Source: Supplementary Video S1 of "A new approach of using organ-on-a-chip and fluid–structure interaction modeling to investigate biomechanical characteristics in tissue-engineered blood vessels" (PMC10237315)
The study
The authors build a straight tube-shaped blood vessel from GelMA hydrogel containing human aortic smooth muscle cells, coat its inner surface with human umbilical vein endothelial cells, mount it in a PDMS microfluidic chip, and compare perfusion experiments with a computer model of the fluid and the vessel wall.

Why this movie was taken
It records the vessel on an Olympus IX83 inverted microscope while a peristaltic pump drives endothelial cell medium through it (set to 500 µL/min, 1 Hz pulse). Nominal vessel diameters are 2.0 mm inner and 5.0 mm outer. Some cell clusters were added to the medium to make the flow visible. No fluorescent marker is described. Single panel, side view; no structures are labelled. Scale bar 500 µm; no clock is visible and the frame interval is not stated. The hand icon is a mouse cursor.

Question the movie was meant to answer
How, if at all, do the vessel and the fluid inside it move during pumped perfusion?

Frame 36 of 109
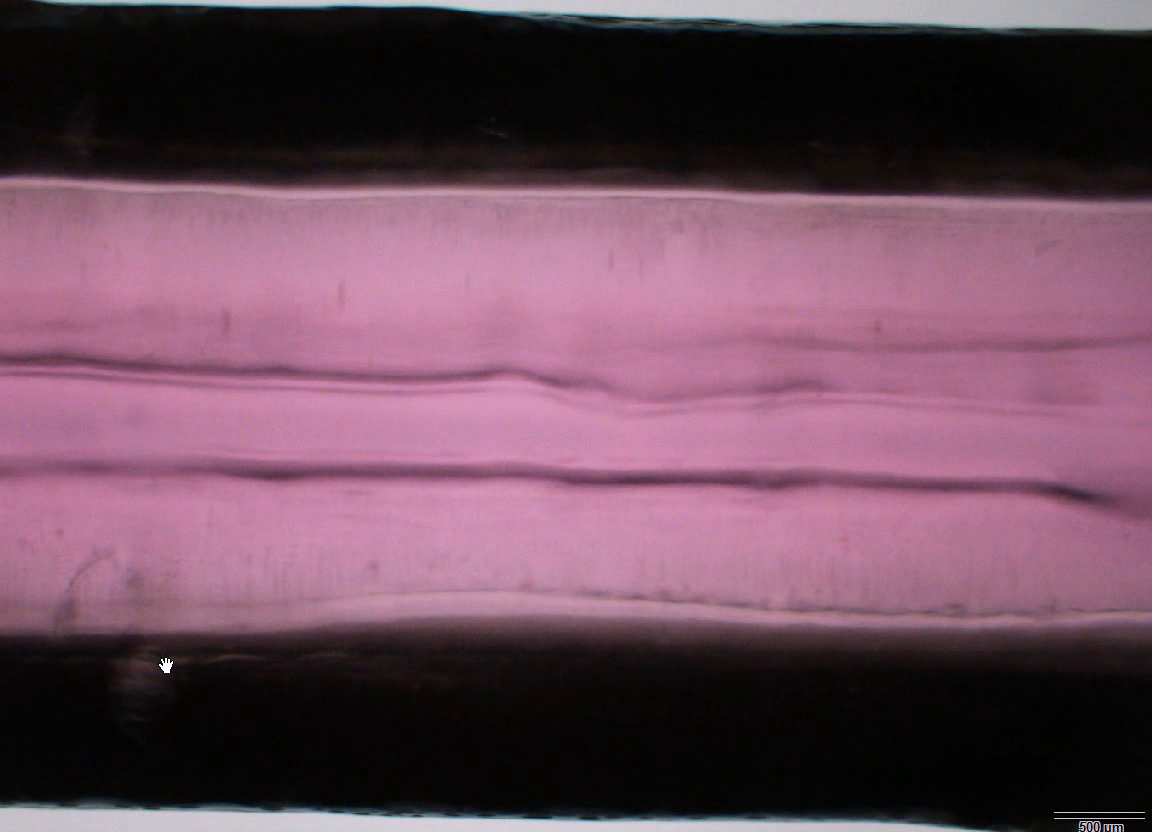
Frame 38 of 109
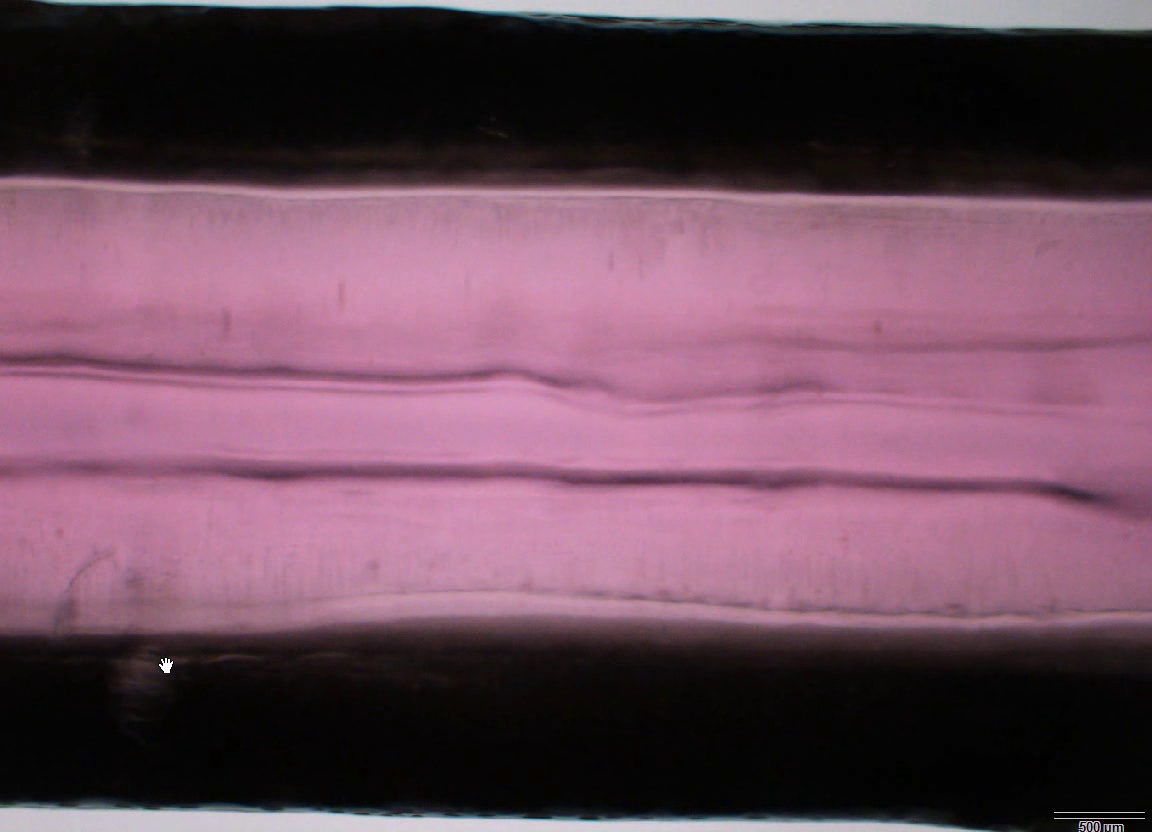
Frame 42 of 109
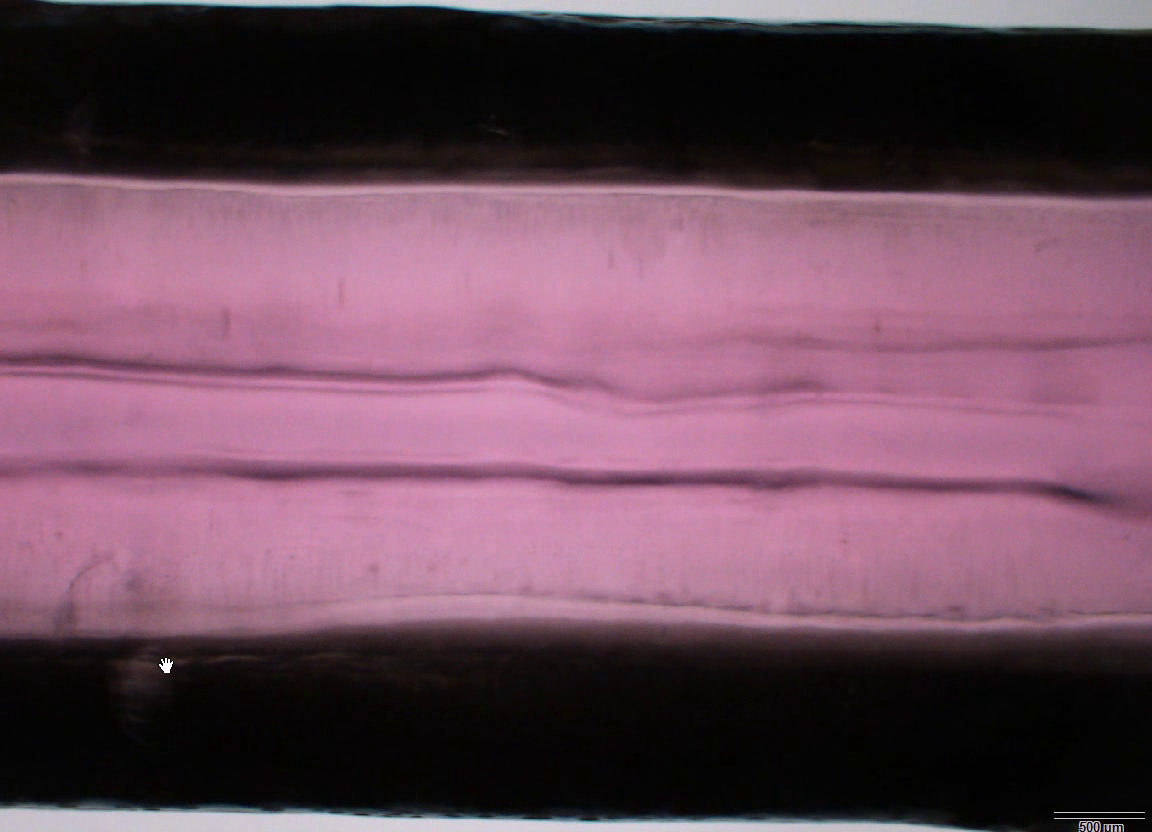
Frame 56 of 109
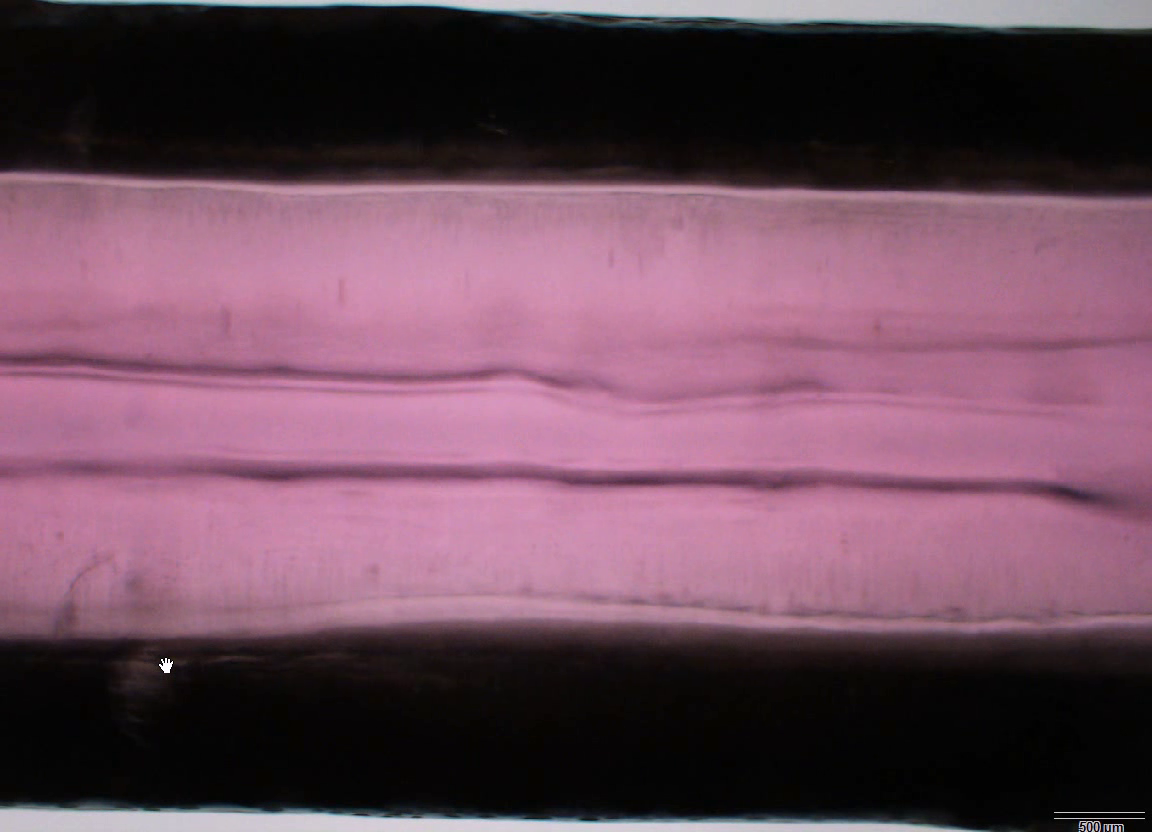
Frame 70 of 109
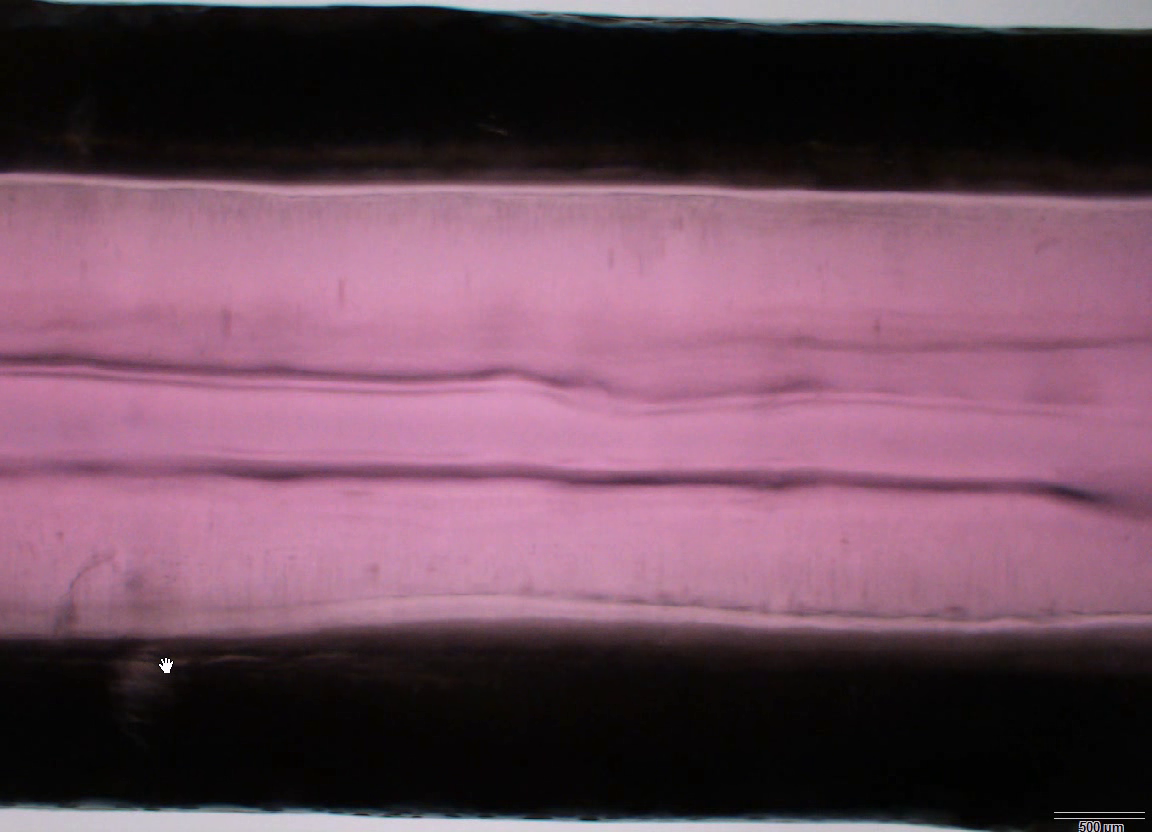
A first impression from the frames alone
Wall storage predicts a large axial gradient in fluid displacement, which can test whether the moving texture is really in the lumen. Seen: the bore swings by about 3%, and the faint texture steps back by only about 0.1 mm around each refill, looking similar across the lumen width. Established: if the bore widens by 3%, its area grows by about 6%, so mass conservation requires the mean axial fluid displacement to change by about 0.06 mm per mm of tube. Inference: over the roughly 6 mm field the two ends should differ by about 0.37 mm during refill, several times the whole observed reversal. A texture advected by the bulk medium should therefore show a strong gradient, perhaps even opposite directions at the two ends. Uniform motion would place it in a near-wall layer, outside the lumen, or in the recording. The gradient also offers another cause of backflow: the opening vessel could draw medium from downstream, with no need for a pump roller to pull fluid backward. The gradient along the axis was not measured in the notes.

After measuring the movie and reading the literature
Drifting cells step back with each vessel pulse
In one movie of a pumped artificial vessel, faint drifting specks end up about 0.1 mm upstream after both complete pulses and show much less difference between the two ends of the view than the main stream should, so they are probably slow cells near the wall.

First, what could not be shown. Depth cannot be measured in this movie. The moment of the back-step is not settled: one dip supports one order of events, while another dip and a partial collapse do not. All results come from one vessel with two complete pulses.

The first reader argued that a vessel widening by 3% forces medium at its two ends to move by different amounts, so a texture without that gradient is not bulk medium. The reasoning holds, with one correction: from before to after a dip, collapse and refill nearly cancel, so they must be separated.

The wall pulse is about 3% and in step along the field. The faint texture drifts downstream at about 2 px per frame, and nothing faster was found. After 2 of 2 complete dips it lies 12-22 px, about 0.1 mm, upstream. Fixed features and dark wall do not show this.

Of seven long-lag windows with a measurable peak, four exclude the gradient of bulk flow and three do not decide. The clearest are a collapse with half refill (seen -4 px, predicted +18) and the opening refill (seen -9, predicted -40). Artificial stretches of such size were recovered. Short windows that also read near zero are not counted, because compression carries old texture forward. The ranges are somewhat too narrow, since frames are near-duplicates.

The best account is slow cells or debris near the wall. If the pulse is 1 Hz they drift at about 0.4 mm/s, far below the paper's 2.65 mm/s mean. This is inference.

Whether the opening vessel draws medium back is open. In dip 2 the full step is present at minimum bore, above chance correlation. But in dip 1 nothing moves until refill begins, and in the last collapse nothing has moved with three quarters of the narrowing done. Carried-over texture may explain both. The opening refill shows no backward movement, which speaks against suction.

The paper does not report the step in the experiment. Its simulation has a prescribed inlet reversal (Figure 5B) and shows the predicted axial gradient in Video S2. Pump pulsation at cell level is known (PMC9508572). What is left as new is modest: this visible texture should not be used as a measure of bulk flow in this movie. Beads at known depth and flow sensors at both ends would decide.

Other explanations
1. Bulk medium with the full storage gradient: about 6%. Against: 4 of 7 long-lag windows exclude it, 0 of 7 favour it clearly, drift too slow. For: all four refill windows have the predicted sign (-9, -6, -2, -5), though plateaus reach -6 too.
2. Bulk medium in a bore whose area changes less than a circle's: about 10%. Half-size predictions (+9, -20, -14, -5) are still outside or at the edge of the ranges; slow drift argues against it.
3. Recording artefact as the whole cause: about 7%. Against: static features 0 px, dark wall incoherent. For: codec carry-over clearly affects short lags and timing.
4. Slow medium outside the vessel in projection: about 7%. Depth is unseen; perfusion is through the lumen.
5. Refill suction as the main cause of backflow (compatible with a near-wall texture, so not additive with the others): about 15%. For: in dip 1 the step appears at frame 40, and there is a 3-5 px backward drift in early refill in both dips. Against: dip 2 timing; no backward motion in the opening refill.

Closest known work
Nearest: PMC10237315 (source, opened): its model already contains inlet reversal and the axial storage gradient. Left as new: the recorded slow texture steps back in 2 of 2 dips and lacks the bulk-size gradient.
PMC9508572 (opened; probably the cited Abello waveform source, inferred): rhythmic pulsing seen at cell level and by flow sensor with a peristaltic pump; rigid slide, no wall storage, no axial comparison.
PMC8879040 (opened, passages): pump backflow in elastomeric chips; different device.
PMC10914436 (title only) and PMC5125588 (abstract opening only): roller pump reverse flow; flow reversal and wall shear in a straight tube.
Searches found no end-to-end tracer comparison in a pulsing engineered vessel; this is not proof that none exists.

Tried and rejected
Pre-to-post-dip displacement as a storage test: collapse and refill nearly cancel (predicted about -7 px, seen -6), so it cannot decide. Lag-5 correlations: peak at 0 in lumen and dark wall alike. Short-lag half-to-full refill windows, counted in my first draft: dropped, because of the codec bias and an unstable bootstrap. Claim that the step happens with narrowing: withdrawn as general, it holds in dip 2 only. Other bands by thirds: too noisy. Sliding-window slopes: dominated by outliers. First stretch control crashed and was rerun; one check returned no output and was rerun.

